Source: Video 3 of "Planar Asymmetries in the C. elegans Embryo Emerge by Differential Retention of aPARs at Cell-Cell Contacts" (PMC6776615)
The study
The authors film living early C. elegans embryos to ask how movements of the contractile actomyosin layer under the cell membrane (cortical flow) relate to the placement of polarity proteins once cells touch each other, around the time left-right asymmetry arises. They compare wild type with embryos in which candidate regulators are depleted or mutated.

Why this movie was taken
It shows an embryo after feeding RNAi against gsk-3, which encodes the kinase GSK-3. Green is NMY-2::GFP (non-muscle myosin II heavy chain); magenta is mCherry::PAR-6 (an anterior/apical polarity protein). Single panel, left side of the embryo, spinning disk confocal, shown as projected apical sections. Frames are 10 s apart for 10 min (printed clock, h:min:s). The caption gives time relative to completion of division of the cell ABp; the methods say such recordings begin at the onset of ABa/ABp division, so the exact zero is unsure. Scale bar 5 µm.

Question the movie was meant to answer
When GSK-3 is depleted, where are myosin and PAR-6 found, and how do their distributions change over time?

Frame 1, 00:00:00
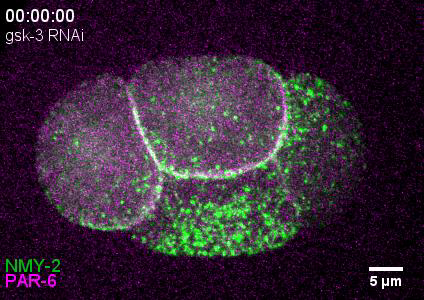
This embryo is at about the four-cell stage, seen from the left: an anterior AB cell (ABa, or ABal if division has finished), a dorsal AB cell (ABp or ABpl), ventral EMS and posterior P2. No furrow is visible to settle the stage, because the AB cells divide roughly along the line of sight.

Under each membrane, NMY-2 pulls on actin filaments, and uneven contraction makes the cortex flow. PAR-6, with PAR-3 and aPKC, marks anterior cortex in the zygote. In wild type, other work shows that contact signals acting through the RhoGAP PAC-1 then largely restrict it to contact-free surfaces. GSK-3 acts in several pathways, including Wnt signalling from P2 to EMS, so its depletion tests whether such signals help position myosin and PAR-6 once cells touch.

At this moment, EMS carries a dense field of myosin foci on its free ventral cortex, sparser beside the dorsal AB cell. P2 has fewer foci, gathered toward its dorsal AB neighbour, and the AB surfaces have few. PAR-6 is diffuse over the AB surfaces but concentrates with myosin along the dorsal AB cell's contacts. Membranes seen edge-on look brighter, and which neighbour contributes the signal cannot be resolved. One frame cannot show flow.

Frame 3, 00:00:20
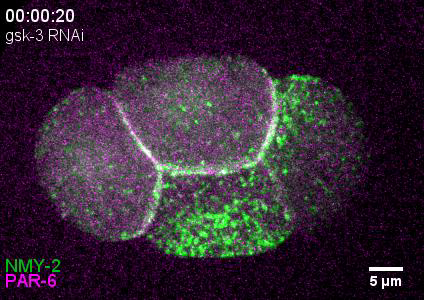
The AB cells are repositioning against their neighbours. In 20 seconds the dorsal AB cell's borders with both anterior AB and P2 shift anteriorly by about 2 µm, while the anterior AB cell settles ventrally. EMS and P2 keep roughly their outer limits, so this is not simple drift of the embryo. In wild type, AB daughters on the left move anteriorly as the AB divisions skew. The direction here fits that chiral movement, but only the left side is visible, so this remains a probable reading.

EMS still carries most of the cortical myosin. Its foci move ventrally at about 2 µm/min, so its dense field now begins slightly farther from the dorsal AB cell. Cortical flow away from the AB contact explains this better than local loss of foci alone. P2 foci remain gathered beside the dorsal AB cell.

PAR-6 stays with myosin along the AB contacts. The anterior AB–EMS border looks sharper, perhaps because it has turned edge-on rather than recruited more protein.

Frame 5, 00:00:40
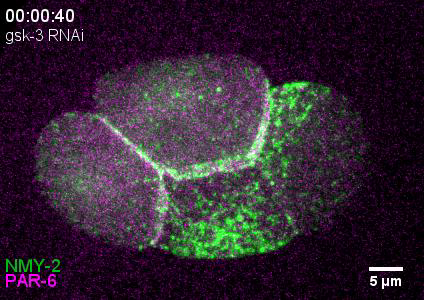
The dorsal AB cell keeps pushing anteriorly and now wedges over its anterior sister. Its leading dorsal edge advances about 3 µm, while its border with P2 follows by only about 1 µm, so the cell is changing shape as well as moving. The anterior AB cell yields ventrally and posteriorly, tilting their shared contact and straightening its border with EMS. This strengthens the chiral-skew reading and suggests that the movement does not require normal GSK-3 levels, assuming the RNAi worked. Skewing of the AB division is probably the driver, though passive pushing between neighbours could contribute.

P2's myosin foci are denser and more linked beside the dorsal AB cell, and sparse posteriorly. Anterior flow or local assembly could produce this. EMS's cortex flows ventrally at 4–5 µm/min while its outline stays put, carrying foci away from the dorsal AB cell. The ventral field barely brightens, so myosin probably also disassembles there.

PAR-6 persists with myosin along the AB contacts. The dorsal AB–EMS contact broadens into a band, probably because it now lies obliquely, so this is not evidence of recruitment.

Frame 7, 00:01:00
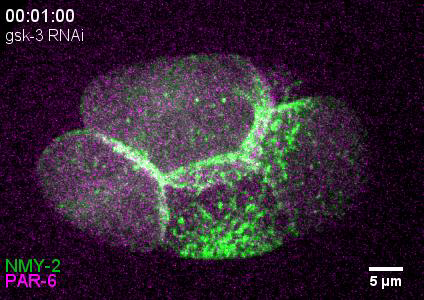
The dorsal AB cell slides another 2 µm or so anteriorly while its posterior-dorsal side pulls away. P2's dorsal edge drops by a similar amount, exposing a faint surface with PAR-6 and myosin behind the AB cell. This is probably its right-hand sister, ABpr, which would favour naming the visible cell ABpl and strengthen the chiral-skew reading.

Myosin now forms a more continuous cable along the dorsal AB cell's ventral and posterior margin, separated from EMS by a widening zone of patchy PAR-6 and myosin. Tilting of the contact explains the widening, but tilt alone may not explain the stronger myosin edge. Local myosin assembly is possible, as is a late division furrow seen end-on. The AB–AB contact also thickens with myosin.

P2's foci condense into a narrower strip beside the AB contact, consistent with anterior flow, although its posterior cortex could also be losing myosin. EMS foci become coarser and sparser toward the AB cell as they flow ventrally at about 5 µm/min. The ventral field they enter gains no signal, so myosin is probably turning over there.

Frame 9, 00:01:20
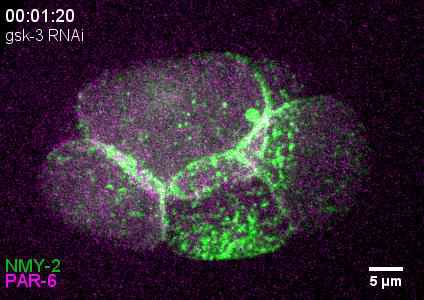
The dorsal AB cell is probably finishing cytokinesis. A compact NMY-2 body appears inside its posterior margin, first as a bar about 2 µm long and, ten seconds later, as a rounder spot. A closing contractile ring seen obliquely and collapsing into a midbody remnant would explain that sequence and its speed; an unrelated cortical cluster is less likely. This supports the late-furrow suggestion and a clock that started before ABp division was complete, so ABpl fits the visible daughter.

Its anterior advance slows to about 1 µm while the anterior AB cell still sinks ventrally, as expected if division was driving the skew.

The ABpl–EMS zone broadens ventrally into a lens of patchy PAR-6 with myosin along both edges, probably an oblique contact whose margins carry myosin. P2's foci remain in a strip next to ABpl, and its border with EMS becomes traceable as a thin myosin line. EMS foci keep flowing ventrally at 4–5 µm/min, which holds the dense field there and thins the cortex beside ABpl.

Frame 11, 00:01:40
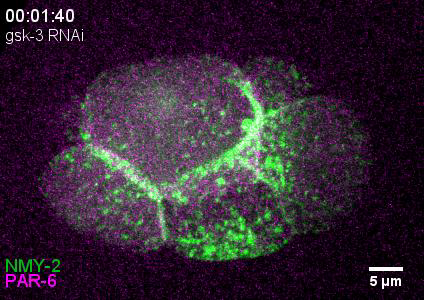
ABpl now shortens rather than advances: its anterior edge draws back by nearly 1 µm while its posterior edge moves forward by 1–2 µm dorsally. As that edge withdraws, more of the presumed ABpr shows behind it, and a faint surface, possibly ABar, appears in front. Rounding after cytokinesis, or rolling out of the projected sections, could explain this.

The NMY-2 body persists, shifting about 1 µm ventrally and settling against ABpl's posterior margin. That persistence favours a midbody remnant over a short-lived cortical cluster.

ABpl's ventral margin descends and thickens into a myosin-rich band while the lens's ventral edge breaks up, as expected if the oblique contact re-tilts. The ABpl–ABpr border also broadens, with both myosin and PAR-6. Tilt or recruitment could do this.

EMS's dense field retreats ventrally, leaving clearer cortex beside ABpl, because its foci still flow ventrally at about 4 µm/min. The field itself starts to dim, so disassembly adds to the flow. P2 keeps its foci near ABpl, now coarser toward EMS, while ABal shows somewhat more scattered foci.

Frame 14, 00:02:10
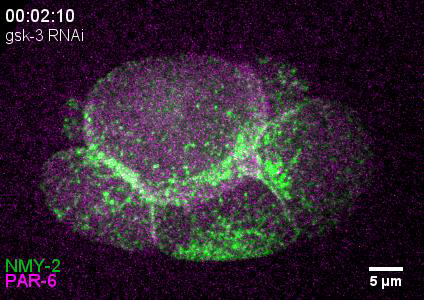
ABpl is dismantling the myosin on its contact with the presumed ABpr. The bright posterior-dorsal rim thins over about 20 s and leaves a faint border in which PAR-6 is now more noticeable, while the outline barely moves. Myosin turnover as cortical contractility falls after division could explain this, though the contact may also be tilting out of the sections. The NMY-2 body merges with the margin and can no longer be picked out, so its persistence is weaker support for a midbody remnant than I suggested.

ABpl's ventral myosin band loosens into separate foci, and PAR-6 with myosin fills the oblique contact below it and the corner shared with EMS and P2. Geometry could still account for that PAR-6.

P2's foci thin dorsally and cluster along the EMS border, which straightens, consistent with ventral flow or local assembly. EMS's flow continues ventrally but slows to about 3 µm/min, compacting a dimming field of finer foci and widening the clear cortex. The ABal–EMS contact shifts anteriorly by over 1 µm and loses myosin, so neighbours are still adjusting.

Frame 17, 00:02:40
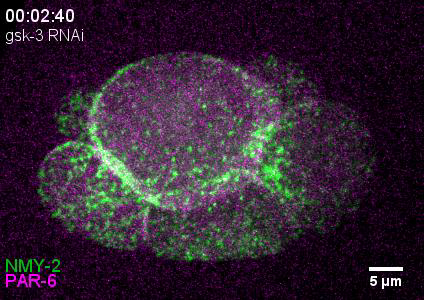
EMS dissolves its ventral myosin field. Within 30 s the dense foci dim, spread toward ABpl and become a sparse, fine mesh across its cortex, so the clear zone beside ABpl largely disappears. The ventral flow has slowed below 1 µm/min, and flow should have kept the field compact, so disassembly with relaxation is the likelier reading. EMS may be entering mitosis: it normally divides minutes after the AB cells, and zygote myosin also shifts to finer foci around mitotic entry.

Bleaching or a focus shift alone does not fit, because ABal gains coarse foci and an edge signal over the same interval, and ABpl's anterior-dorsal rim brightens with NMY-2. The AB daughters are probably rebuilding contractile cortex after division, although rim tilt could add to ABpl's signal.

P2 keeps its cluster at the ABpl–EMS corner, while its border with EMS fades and its ABpl contact blurs, probably by tilting. PAR-6 remains with myosin along the ABal–ABpl contact and, more faintly, the ABpl–EMS contact, with no clear gain despite myosin's rearrangement.

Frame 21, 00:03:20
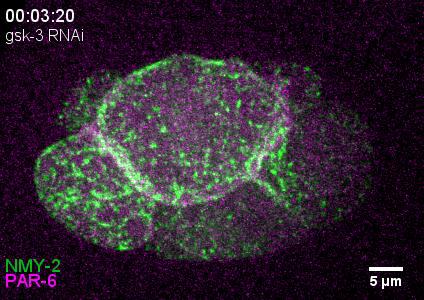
The AB daughters keep rebuilding contractile cortex while EMS relaxes further. ABal gathers its scattered NMY-2 foci into coarse clusters and short linked strands, and ABpl, whose foci were mainly ventral, now carries them across most of its exposed surface. Foci appear throughout ABpl and move inward from its edges at only about 1 µm/min, so local assembly probably contributes more than flow. EMS meanwhile loses most of its fine mesh, strengthening the relaxation reading; approaching mitosis remains likely but unproven.

ABpl extends posteriorly on its dorsal side by 2–3 µm and its anterior edge follows slightly. Its broad contact zone with EMS narrows to a curved line, so PAR-6 there probably marks a re-tilted contact rather than new recruitment. P2's cluster thins into a strip beside ABpl. A round NMY-2 outline in ABal beside EMS might be a bleb.

PAR-6 remains with NMY-2 at the ABal–ABpl contact and does not gather in ABpl's middle, where it stays about 1.1 times the surrounding level. In the paper's wild-type movie, ABpl's myosin flows inward at about 2.5 µm/min from 01:00 into a medial ring, and PAR-6 forms a central patch nearly twice as bright as its surroundings by this clock time. The weak inward flow and missing patch are therefore candidate effects of GSK-3 depletion, allowing for different cell-cycle timing.

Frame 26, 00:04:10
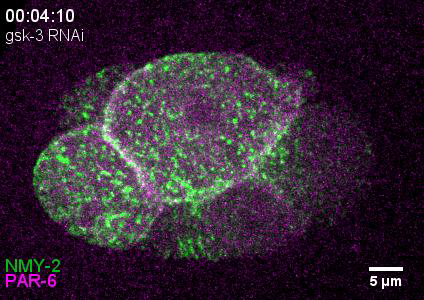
EMS is probably starting cytokinesis. Over about 30 s, NMY-2 gathers from scattered anterior-ventral foci into two patches, one on the ventral edge and one just below ABpl, roughly in line across the cell, while the cortex posterior to them stays almost clear. A RhoA-driven contractile band at the equator, with relaxed cortex toward the pole, would explain this pattern and its timing after the earlier myosin loss. The dorsoventral alignment fits a roughly anterior-posterior division, but no ingression is visible, so a local contractile patch remains possible.

P2 loses foci, and the myosin line at its EMS border fades, by disassembly or tilting as EMS changes shape.

ABpl's posterior side extends another 2 µm or so, its dorsal outline smooths, and its foci become more discrete. ABal's linked strands break up, then some coarse clusters return; its round outline vanishes within 20 s, so the bleb reading stays unproven.

The ABal–ABpl contact narrows and loses NMY-2 while PAR-6 remains, most visibly near EMS, suggesting that PAR-6 can stay there with less myosin.

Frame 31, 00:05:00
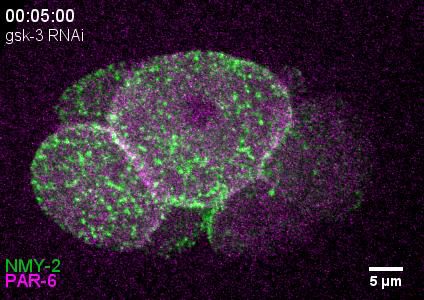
EMS is now clearly in cytokinesis, which confirms the previous note's reading. The two NMY-2 patches join within about 10 s into one band running from beneath ABpl to the ventral surface. The band then narrows as a ventral furrow opens, reaching roughly 2–3 µm deep. RhoA-driven actomyosin contraction would explain this sequence. The furrow separates an anterior daughter, presumably MS, from a posterior one, presumably E, so a roughly anterior-posterior division still occurs. In other work, Wnt and MES-1/SRC-1 signals act partly redundantly to orient EMS division [PMC11030239], so this does not show that GSK-3 is unneeded.

ABpl's ventral margin dips toward the furrow and stays rich in myosin, while E bulges up beside it. In wild type, ABpl extends a lamellipodium into this groove and adheres mainly to MS [PMC8484649], so ABpl may be protruding actively. Passive deformation by EMS's shape change is the alternative, and no thin protrusion is resolved here.

Both AB cells keep coarse foci. On their shared contact, PAR-6 dominates toward EMS and overlaps NMY-2 dorsally, strengthening the view that PAR-6 can persist there with little myosin. P2 stays quiet.

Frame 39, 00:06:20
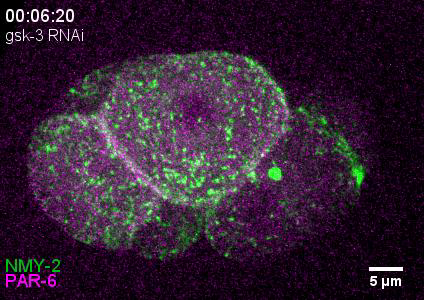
P2 now follows EMS into what is probably cytokinesis. Its quiet cortex first gains scattered posterior foci, which within about 50 s condense into an NMY-2 band from ABpl along the dorsal-posterior side, brightest at its posterior end. RhoA-driven assembly at an oblique equator would explain this, but without clear ingression a contractile cap remains possible. PAR-6 shows no matching enrichment, so myosin can concentrate there without it.

EMS's furrow band thins within about 30 s, while the cleft persists and sparse foci return to both daughters. This fits ring disassembly and cortical recovery, though closure is unseen.

A round NMY-2 body appears at the ABpl–E–P2 corner and grows to about 2 µm without moving far. It may be a myosin-rich bleb or a midbody remnant entering the sections.

ABpl's sagging ventral margin rounds up and its foci crowd ventrally, by flow or local assembly. ABal's foci become finer and dimmer, suggesting relaxation. PAR-6 persists along their contact.

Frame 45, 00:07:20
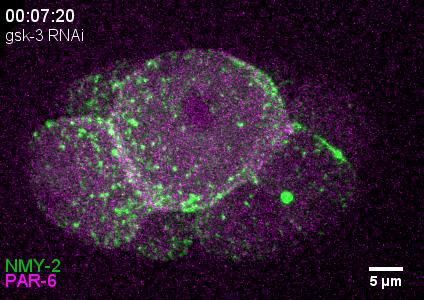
P2 now divides in earnest, which strengthens the cytokinesis reading. Its patchy NMY-2 band tightens within about 20 s into a thin continuous line, whose posterior end then draws in by about 4 µm. A constricting RhoA-driven ring seen nearly edge-on would explain this. A faint surface lies dorsal to it, presumably C, with P3 below, though the separation is not seen to finish.

ABpl clears foci from the middle of its exposed cortex over about 40 s. Foci remain along its ventral and anterior sides and posterior-dorsal rim, and the ventral ones coalesce above the MS–E cleft. Ventral flow may contribute, but foci retained elsewhere suggest local disassembly too. Its nucleus still excludes NMY-2, so ABpl is probably not yet in mitosis.

PAR-6 stays on ABpl's contacts and does not gather with its ventral myosin.

The round NMY-2 body moves steadily about 4 µm ventral-posteriorly at constant size. This favours a discrete remnant over a bleb, though its host cell remains unclear.

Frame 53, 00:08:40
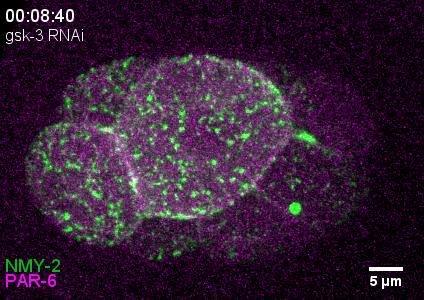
P2 is nearing the end of cytokinesis. The posterior end of its NMY-2 ring draws in another 5 µm or so, leaving a short thick bar beside ABpl and a faint C–P3 boundary behind it. A ring closing eccentrically toward ABpl would explain this; complete closure is not shown.

ABpl's middle cortex stays sparse until about 07:40, then roughly doubles its foci over the next 40 s. They appear in dorsal and ventral halves alike, with only a modest posterior-ventral drift of 2–3 µm/min around 08:20, so renewed local assembly fits best. Its ventral clump meanwhile spreads into a thin line. The NMY-2-poor nuclear shadow dims as foci cover it and shifts about 4 µm ventrally, so the cell or its nucleus is probably moving and different cortex is entering the sections. The earlier clearing may therefore have been partly optical. Nothing here shows nuclear envelope breakdown.

MS and E stay sparse as their ventral cleft shallows, probably as the sisters press together. The ABal–ABpl contact sharpens and retains PAR-6, with NMY-2 later patchy along it. PAR-6 does not gather at ABpl's new foci or P2's ring, so the two proteins remain only partly coupled.

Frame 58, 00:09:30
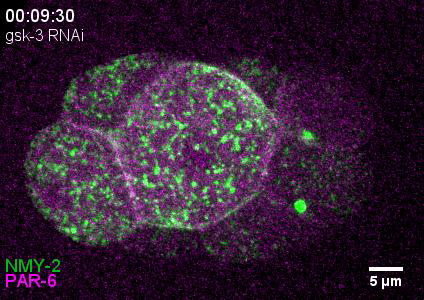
ABpl is shifting ventrally, and its cortical myosin moves with it. From about 09:00 nearly all of its foci travel ventrally at about 3 µm/min, its dorsal margin sinks by about 1 µm, its ventral margin bulges by nearly 2 µm, and the NMY-2-poor central shadow slides the same way. In wild type, ABpl makes a long movement across the embryo at the seven- to eight-cell stage [PMC8484649], so this is probably its start. Foci slightly outpace the margins, so some ventral cortical flow is likely; rolling of the embryo could contribute, since ABal's foci drift too.

The foci also brighten and join into short strands without becoming more numerous, suggesting growth or merging of existing clusters. ABal's and the presumed ABar's foci also brighten, perhaps as contractility rises in all AB cells before their next division. The persisting shadow weakens the idea of nuclear envelope breakdown.

P2's division ring appears to collapse into a midbody-like remnant: its short NMY-2 bar compacts from about 3.5 to 2 µm and becomes a spot that stays in place while ABpl's posterior margin withdraws over 1 µm from it. Membrane separation is unresolved.

The ABal–ABpl contact curves and loses its NMY-2 patches from about 09:10, while PAR-6 remains. PAR-6 also stays along ABpl's posterior edge and does not follow the foci. Retention at contacts independent of dense myosin is likely, although edge-on membrane may exaggerate it.

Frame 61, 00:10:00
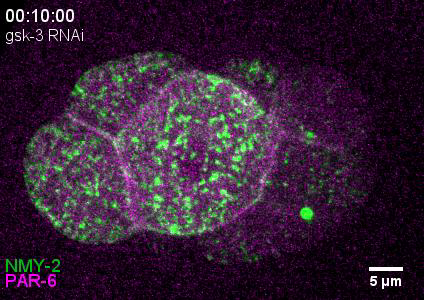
ABpl's cortex keeps moving ventrally while its myosin regroups. Over 30 s its foci travel ventrally at about 3.5 µm/min, almost without exception, and its central NMY-2-poor shadow slides with them. Its dorsal margin flattens and sinks over 1 µm as ABar spreads posteriorly over it, while its ventral margin bulges slightly. ABar may push ABpl, or ABpl may be starting its own ventral migration, with some cortical flow added because the foci outrun the margins. Its short NMY-2 strands coarsen into foci that leave the middle and a strip beside ABar sparse, probably by merging and turnover. ABal's foci instead become finer as myosin lines its anterior-ventral edge.

P2's midbody-like spot shrinks and dims, by disassembly or leaving the sections. The round NMY-2 body drifts another 1.5 µm at constant size.

PAR-6 stays along the ABal contacts and ABpl's posterior margin while myosin regroups, and it is still not enriched in ABpl's middle. In the paper's wild-type movie, ABpl gathered PAR-6 into a medial patch about twice as bright as its surroundings from roughly 03:30 to 06:40. This gsk-3 RNAi embryo never does so in 10 minutes, which suggests that GSK-3 helps move PAR-6 from contacts to the middle of the free surface, though one embryo of each kind cannot prove it.

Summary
Myosin repeatedly assembles, flows and disassembles in each cell's cortex as divisions and neighbour contacts reshape the embryo, while PAR-6 stays mainly near contacts. From 00:00 to 01:00 the dorsal AB cell slides anteriorly over its anterior sister, probably as the AB divisions skew. A compact NMY-2 body at 01:20 suggests cytokinesis was ending. EMS's cortex flows ventrally at about 4–5 µm/min from 00:20 to 01:40, much as in the wild-type movie, then slows and loses its dense ventral myosin from 02:10 to 03:20, probably as it enters mitosis. ABal and ABpl meanwhile gain coarse foci, consistent with contractility recovering after division. EMS builds an equatorial band from about 04:10 and furrows ventrally by 05:00. P2 assembles a band by 06:20, which constricts to a midbody-like spot by 09:20, although membrane separation is not resolved in either cell. ABpl's foci clear centrally around 07:00 and return by 08:20, mostly by local turnover. From about 09:00 they move ventrally at 3–3.5 µm/min as the cell itself shifts ventrally.

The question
Myosin starts on EMS's ventral cortex, in P2 beside ABp and along AB contacts (00:00). It then shifts to AB-cell foci (03:20), the EMS furrow (05:00), the P2 ring (06:20–08:40) and again dense AB foci (09:30–10:00). PAR-6 remains along AB-cell contacts throughout. It fades relative to ABpl's surface at the EMS and P2 contacts but stays strong at the ABal contact, and it does not visibly gather at P2's ring or ABpl's foci.

The clearest difference from the paper's wild-type movie is in ABpl's middle. In wild type, myosin flows inward from the contacts at about 2–2.5 µm/min between 01:00 and 04:00, forms a medial ring, and PAR-6 collects inside it at about twice the surrounding level from about 03:30 to 06:40. Here inward flow stays near or below 1 µm/min, no ring forms and PAR-6 in the middle stays at 0.9–1.2 times its surroundings for 10 minutes. EMS furrows more than a minute later here, but that delay is too short to explain a patch that never appears. This suggests that GSK-3 helps transfer PAR-6 from contacts to the middle of the free surface, perhaps through cortical flow. One embryo of each kind, tilting contacts and unshown depletion limit the conclusion.

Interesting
1. PAR-6 outlasts NMY-2 on the ABal–ABpl contact and never accumulates medially. Weak flow may fail to carry it off the contact, or it may be held there more tightly. I am fairly sure of the missing patch and moderately sure of the separation from myosin, less so of the cause. Measuring PAR-6 exchange at the contact, and lowering flow in otherwise normal embryos with temperature-sensitive NMY-2, would separate these.

2. EMS furrows from its ventral surface, and P2's ring retracts from its posterior end toward ABpl. In wild type, the AB and P1 furrows also ingress one-sidedly [PMC6983721], so this need not reflect GSK-3 loss. AB contact might anchor or slow one side of each ring. I am fairly sure of P2's one-sided retraction, but the contact explanation is a guess. Imaging rings in three dimensions, in intact embryos and in isolated cells given or denied an AB neighbour, would test it.

3. A round NMY-2 body appears near the ABpl–E–P2 corner at about 05:30, then travels about 8 µm by 10:00 at nearly constant size. The wild-type movie shows a similar body at the ABpl–EMS–P2 corner, so it is probably a normal structure such as a midbody remnant being carried by, or inside, a cell. Its movement is clear, but its identity and host are not. Membrane and midbody markers, such as ZEN-4 or CYK-4, would show its origin and whether it is engulfed.

